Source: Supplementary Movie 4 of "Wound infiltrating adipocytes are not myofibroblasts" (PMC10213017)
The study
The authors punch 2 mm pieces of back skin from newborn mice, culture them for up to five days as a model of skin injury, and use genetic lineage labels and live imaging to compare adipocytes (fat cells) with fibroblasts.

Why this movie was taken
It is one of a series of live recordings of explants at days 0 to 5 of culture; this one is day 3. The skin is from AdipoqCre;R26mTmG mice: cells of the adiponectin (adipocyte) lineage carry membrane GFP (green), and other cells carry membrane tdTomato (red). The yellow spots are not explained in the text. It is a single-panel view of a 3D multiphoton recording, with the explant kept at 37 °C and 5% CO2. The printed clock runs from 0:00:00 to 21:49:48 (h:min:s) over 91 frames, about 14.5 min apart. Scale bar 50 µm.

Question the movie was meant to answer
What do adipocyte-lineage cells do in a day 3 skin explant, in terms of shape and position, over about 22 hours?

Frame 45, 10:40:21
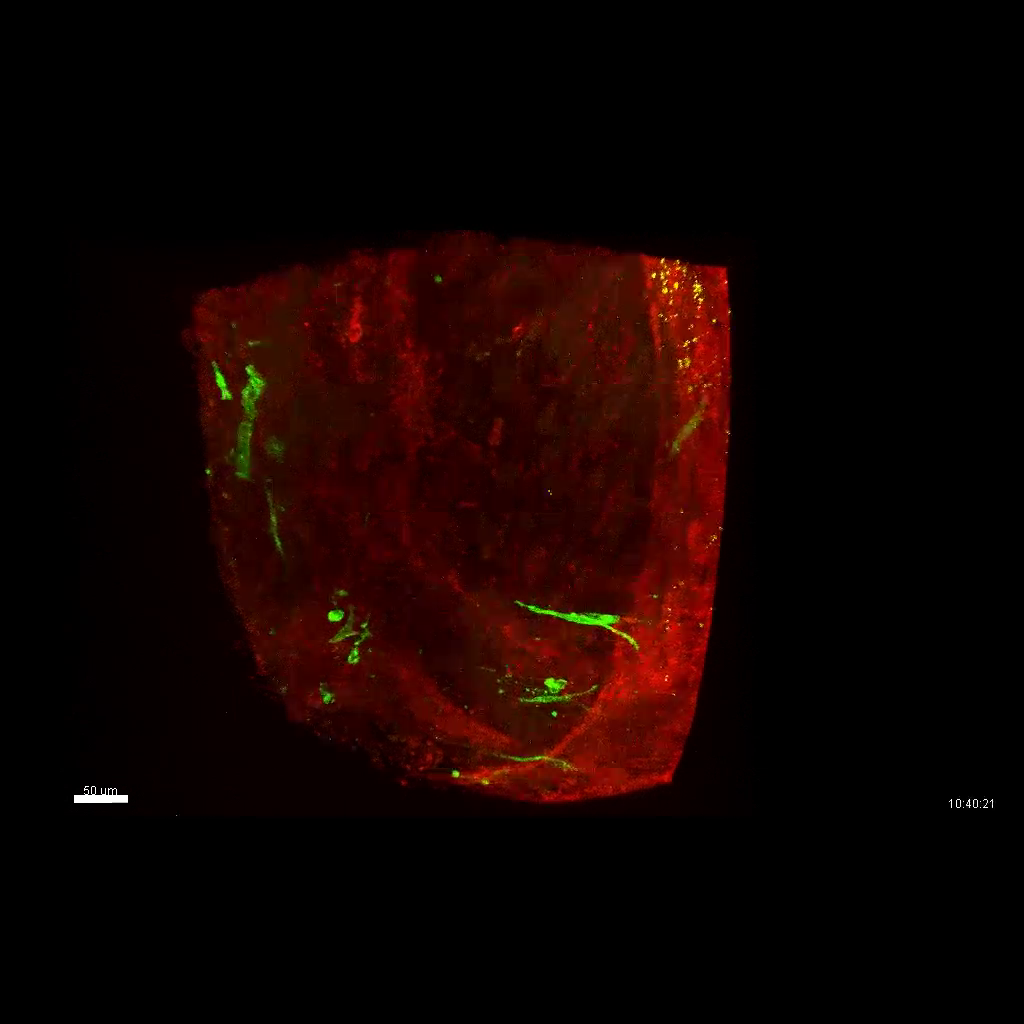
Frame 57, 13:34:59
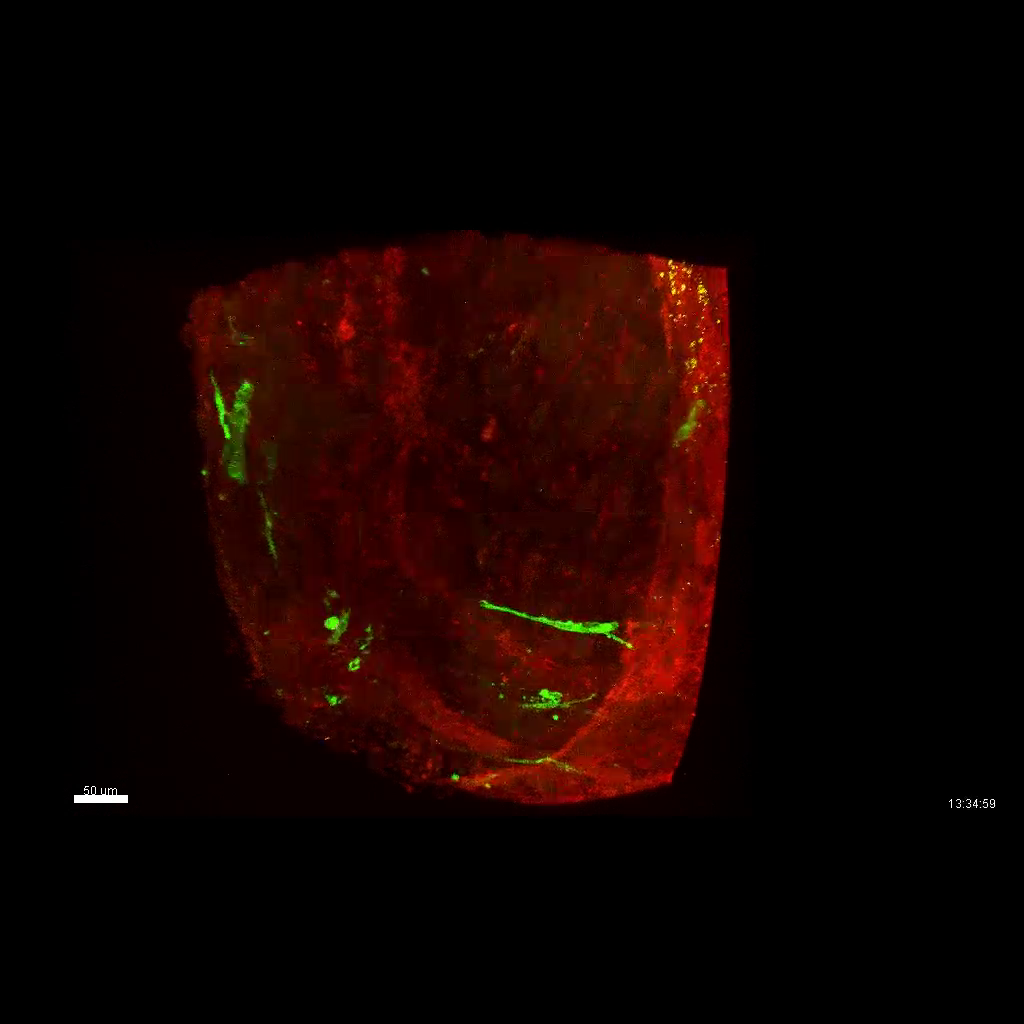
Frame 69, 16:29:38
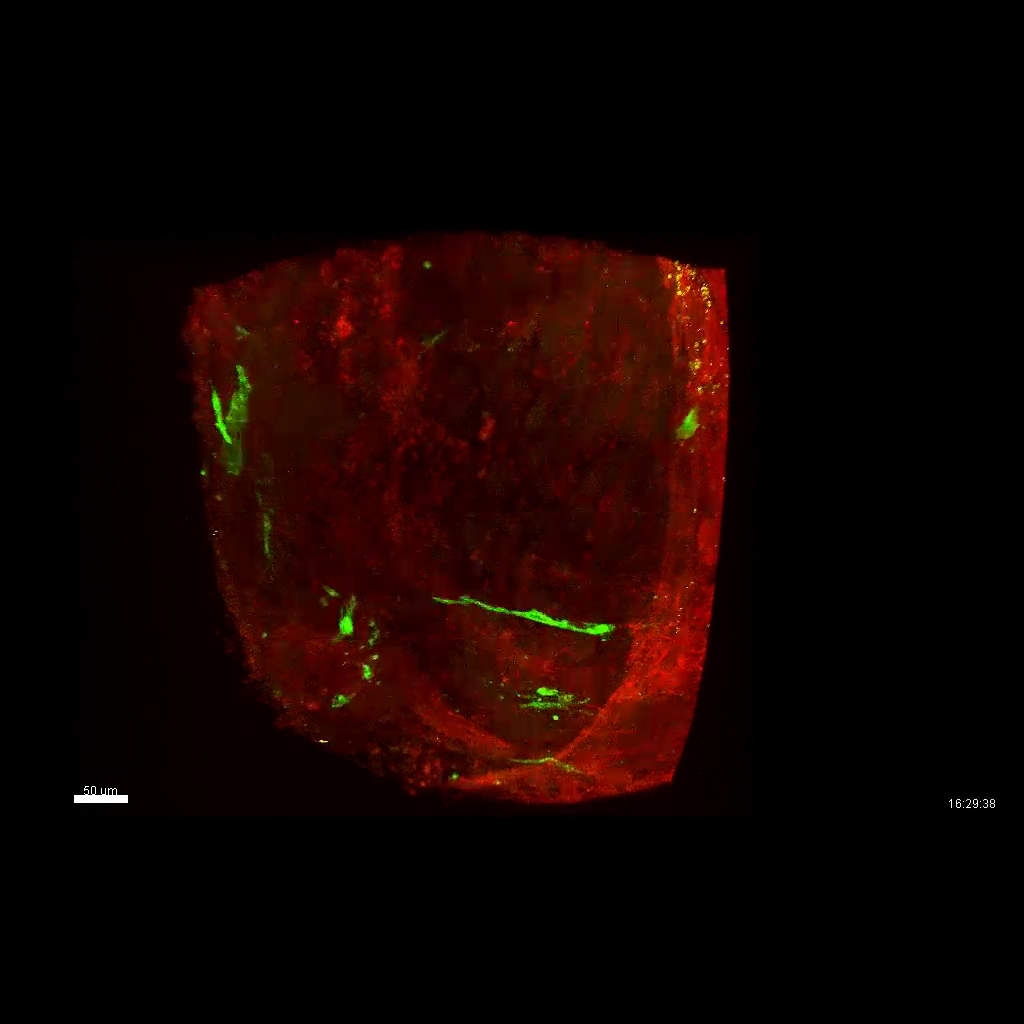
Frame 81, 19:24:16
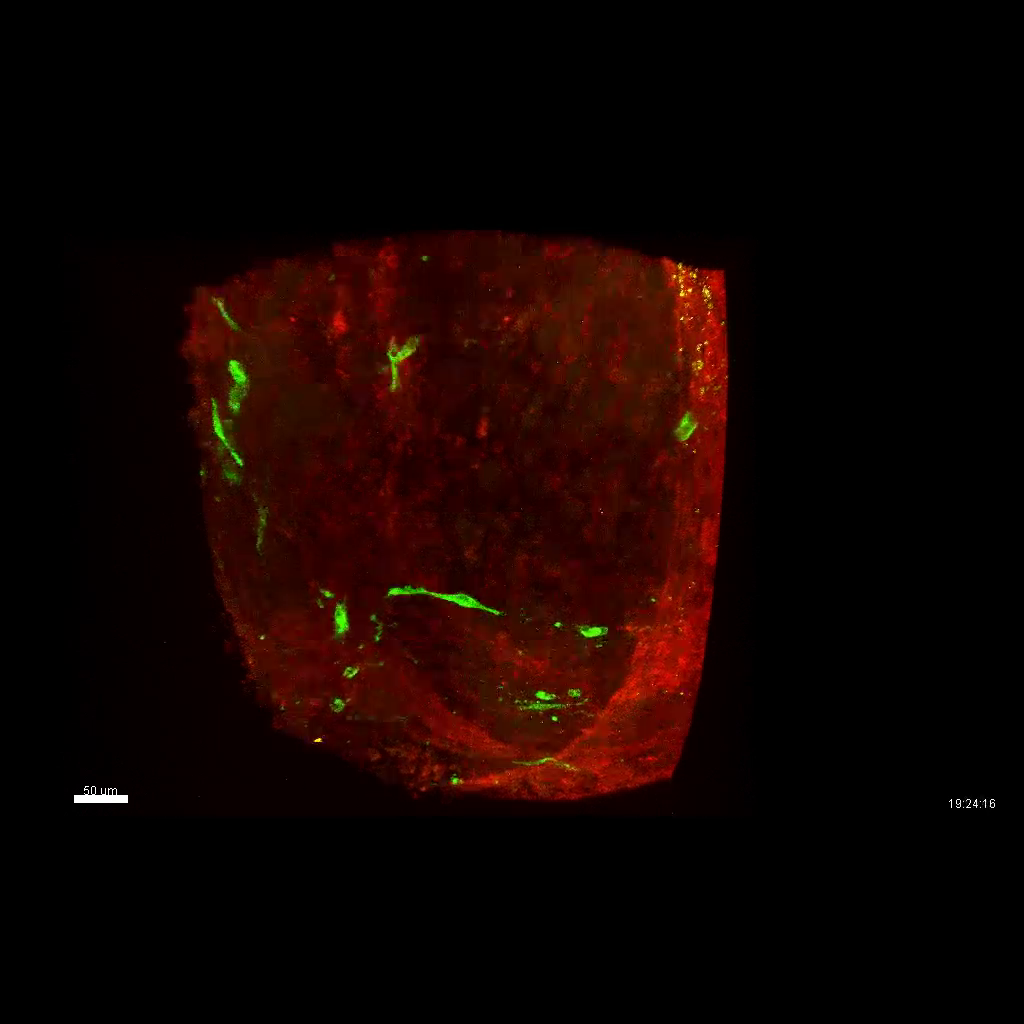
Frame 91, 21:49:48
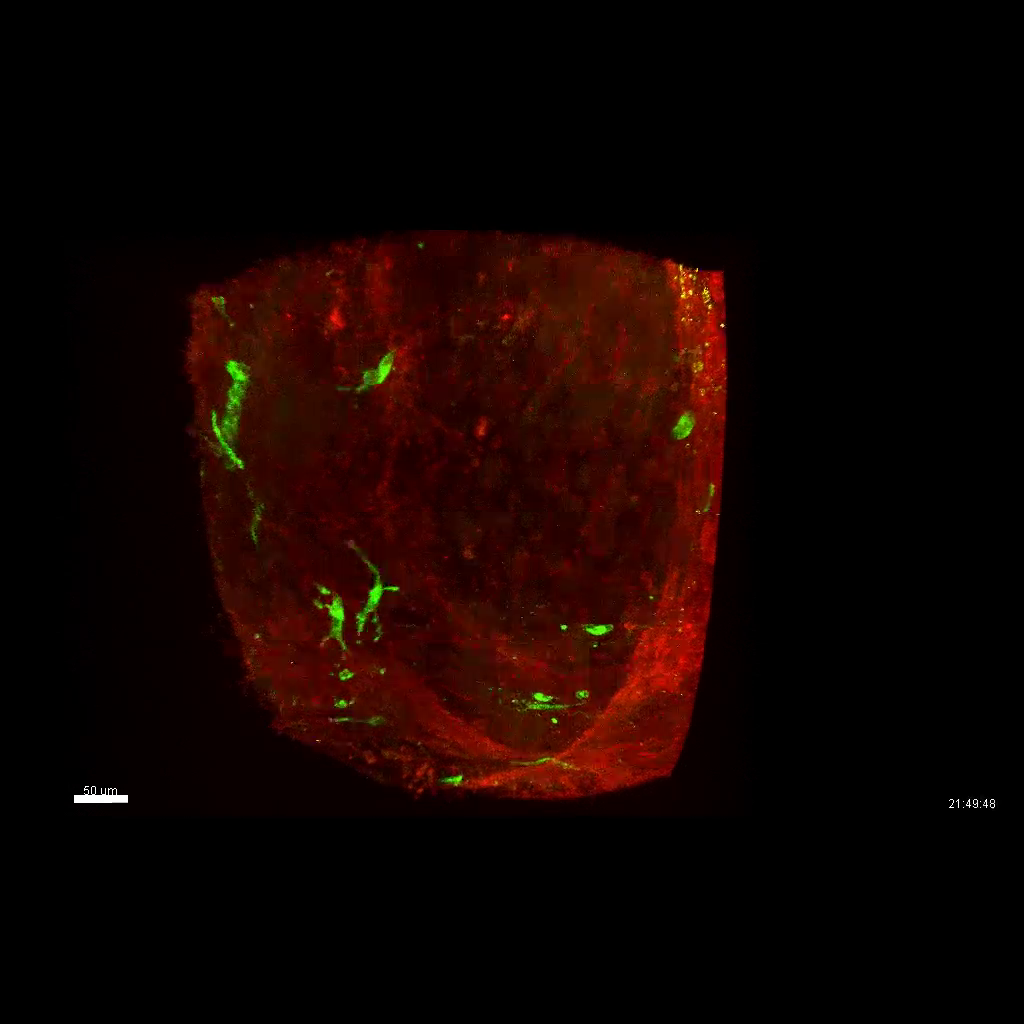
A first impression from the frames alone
Rupture of the rear link coincides with a switch from slow stretching to a fast burst of movement. Seen: the GFP-rich swelling creeps forward at roughly 8 µm/h (about 25 µm over 3 h, 14:47-17:57) while the cell is stretched between leading process and rear bulb. The link then thins and breaks by about 18:26, and the swelling travels at roughly 45 µm/h until about 19:53. The tip advances much less than the body, so the body catches up with its front. Inference: the cell was held by a rear tether under tension, and release, rather than a new motility programme, set the moment of translocation. This would make detachment the limiting step for adipocyte-lineage cells leaving their niche. Speeds are my estimates from a projected view.

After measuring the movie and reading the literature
Fat-lineage cell speeds up after losing its tail
In one injured-skin recording, one stretched fat-lineage cell crept along until its thin tail parted from a neighbouring cell, and at about the same time its body became roughly four to seven times faster; whether the parting caused this is untested, and in the one other parting that could be tracked the cell slowed down.

The question was whether a stretched adipocyte-lineage cell in a day 3 explant was held by a rear tether whose break released a burst of movement. The decisive tests, cutting the link, blocking myosin and faster 3D tracking, cannot be done on this file. The test that could be done, looking for the sequence elsewhere, gave one trackable case, and it went against the claim: on day 4 a stretched link thins and breaks, and the body slows from 9.3 to 1.9 um/h. The sequence therefore stands for one of two trackable partings.

In the one cell it is real. The swelling moved at about 7 um/h until 18.08 h (17.9-18.3) and at about 54 um/h afterwards; a second tracker gives 14 and 52. Link signal fell from 117 at frame 70 to 20 at frame 75 and 12 at frame 76, when a bead was left behind. Thinning precedes the change by about an hour; break and change coincide at this frame rate. The tip gained less, 11 to 25 um/h. Drift is too small to explain this.

The geometry needs correcting. The first frames show two cells crossing. One becomes compact near x = 600 and stays there. That is the supposed rear bulb. The mover has its own curved tail, which runs past this neighbour and retracts for hours. So the cell probably drew its tail off a neighbour rather than tearing away from its own rear.

Did release cause the burst? It is about as likely as not. Nothing shows the body accelerating before the link was nearly gone. But elastic release should be fastest at once and then fade, whereas speed held for about two hours. The neighbour did not recoil promptly, and no red-tissue recoil was found, though that measure is insensitive to local strain. Active contraction could have both broken the tail and driven the body, and frames 14.5 min apart cannot order these. Adhesion to the neighbour, tension and myosin are untested. That detachment limits how adipocyte-lineage cells leave their niche is not supported.

The source paper reports relocation, alternation of stationary and migratory states and variable velocity; neither the text passages read, Figs 2 and 3 nor Supplementary Figs 2 and 3 show a tail rupture with a linked burst. Stretch, trailing-edge failure and fast translocation are known as slingshot migration. This is a single new case of that kind, in an unusual cell type; a hold by a neighbouring cell is the only new idea, and it is unproven.

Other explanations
1. Active rear contraction or a motility switch causes both tail break and burst. For: sustained, non-decaying speed, later tip gain, about 1 h of thinning, a break without burst on day 4. Against: no clear body acceleration before the link is nearly gone. About 0.35; 14.5-min frames cannot order these.
2. One cell tears and leaves its own rear as a fragment (first reader's geometry). For: after about f20 the two bodies overlap and GFP cannot show a boundary; no nuclear label. Against: two bodies in f1-5 and a curved tail running past the 'bulb'. About 0.12 (concerns geometry, so can coexist with release).
3. Coincidence of one break and one burst. For: n = 1 and the day 4 parting. About 0.1.
4. Turning in depth changes projected speed. Could alter the ratio, hardly the whole 130 px shift. About 0.04 as main cause.
5. Drift or video artefact. Nearby references steady. About 0.01.

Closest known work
Nearest, opened: PMC6414652 (Wang 2019, passages read), 'slingshot migration'. Same: stretched cell, trailing-edge failure, fast translocation, residual puncta; seen in synthetic fibres and collagen; sensitive to contractility. Different: here an adipocyte-lineage cell in a skin explant, link ending at a neighbour, no recoil seen, 2 h burst. Left as new: only the cell type and setting, and a possible cell-to-cell rather than matrix hold, unproven.
Opened: PMC6113741, Drosophila fat body cells move to wounds by adhesion-independent peristalsis without accelerating; a different mode.
Abstract only: PMC6863396, active rear retraction in 3D through membrane tension; PMC10881163, fibroblasts migrate discontinuously with abrupt tail retractions.
PMC10213017 is the source paper (passages read).

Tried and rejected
First peak tracker locked on to the left-hand cell and was replaced. The jump at f60-61 is a tracking-window edge and was excluded. Codec steps, drift and red-tissue shift do not explain the change.
Other partings, with the same tracker run on the main cell as positive control (14 to 52 um/h):
- Day 4 upper body: link fades to background on the measured path at f21, faint beads to about f24. Drift-corrected speed 9.3 before and 1.9 um/h after. Against the claim.
- Day 4 forked cell, parts at f13-14: the window slid on to the cell below; its 4.5 to 12.7 um/h is invalid.
- Day 2 upper cell, parts at f37-38: fitted speed rises from 8.2 to 24 px/h, but single steps jump by tens of px and the later shift accompanies loss of the right-hand process and rounding at f42-48. Inconclusive, neither for nor against.

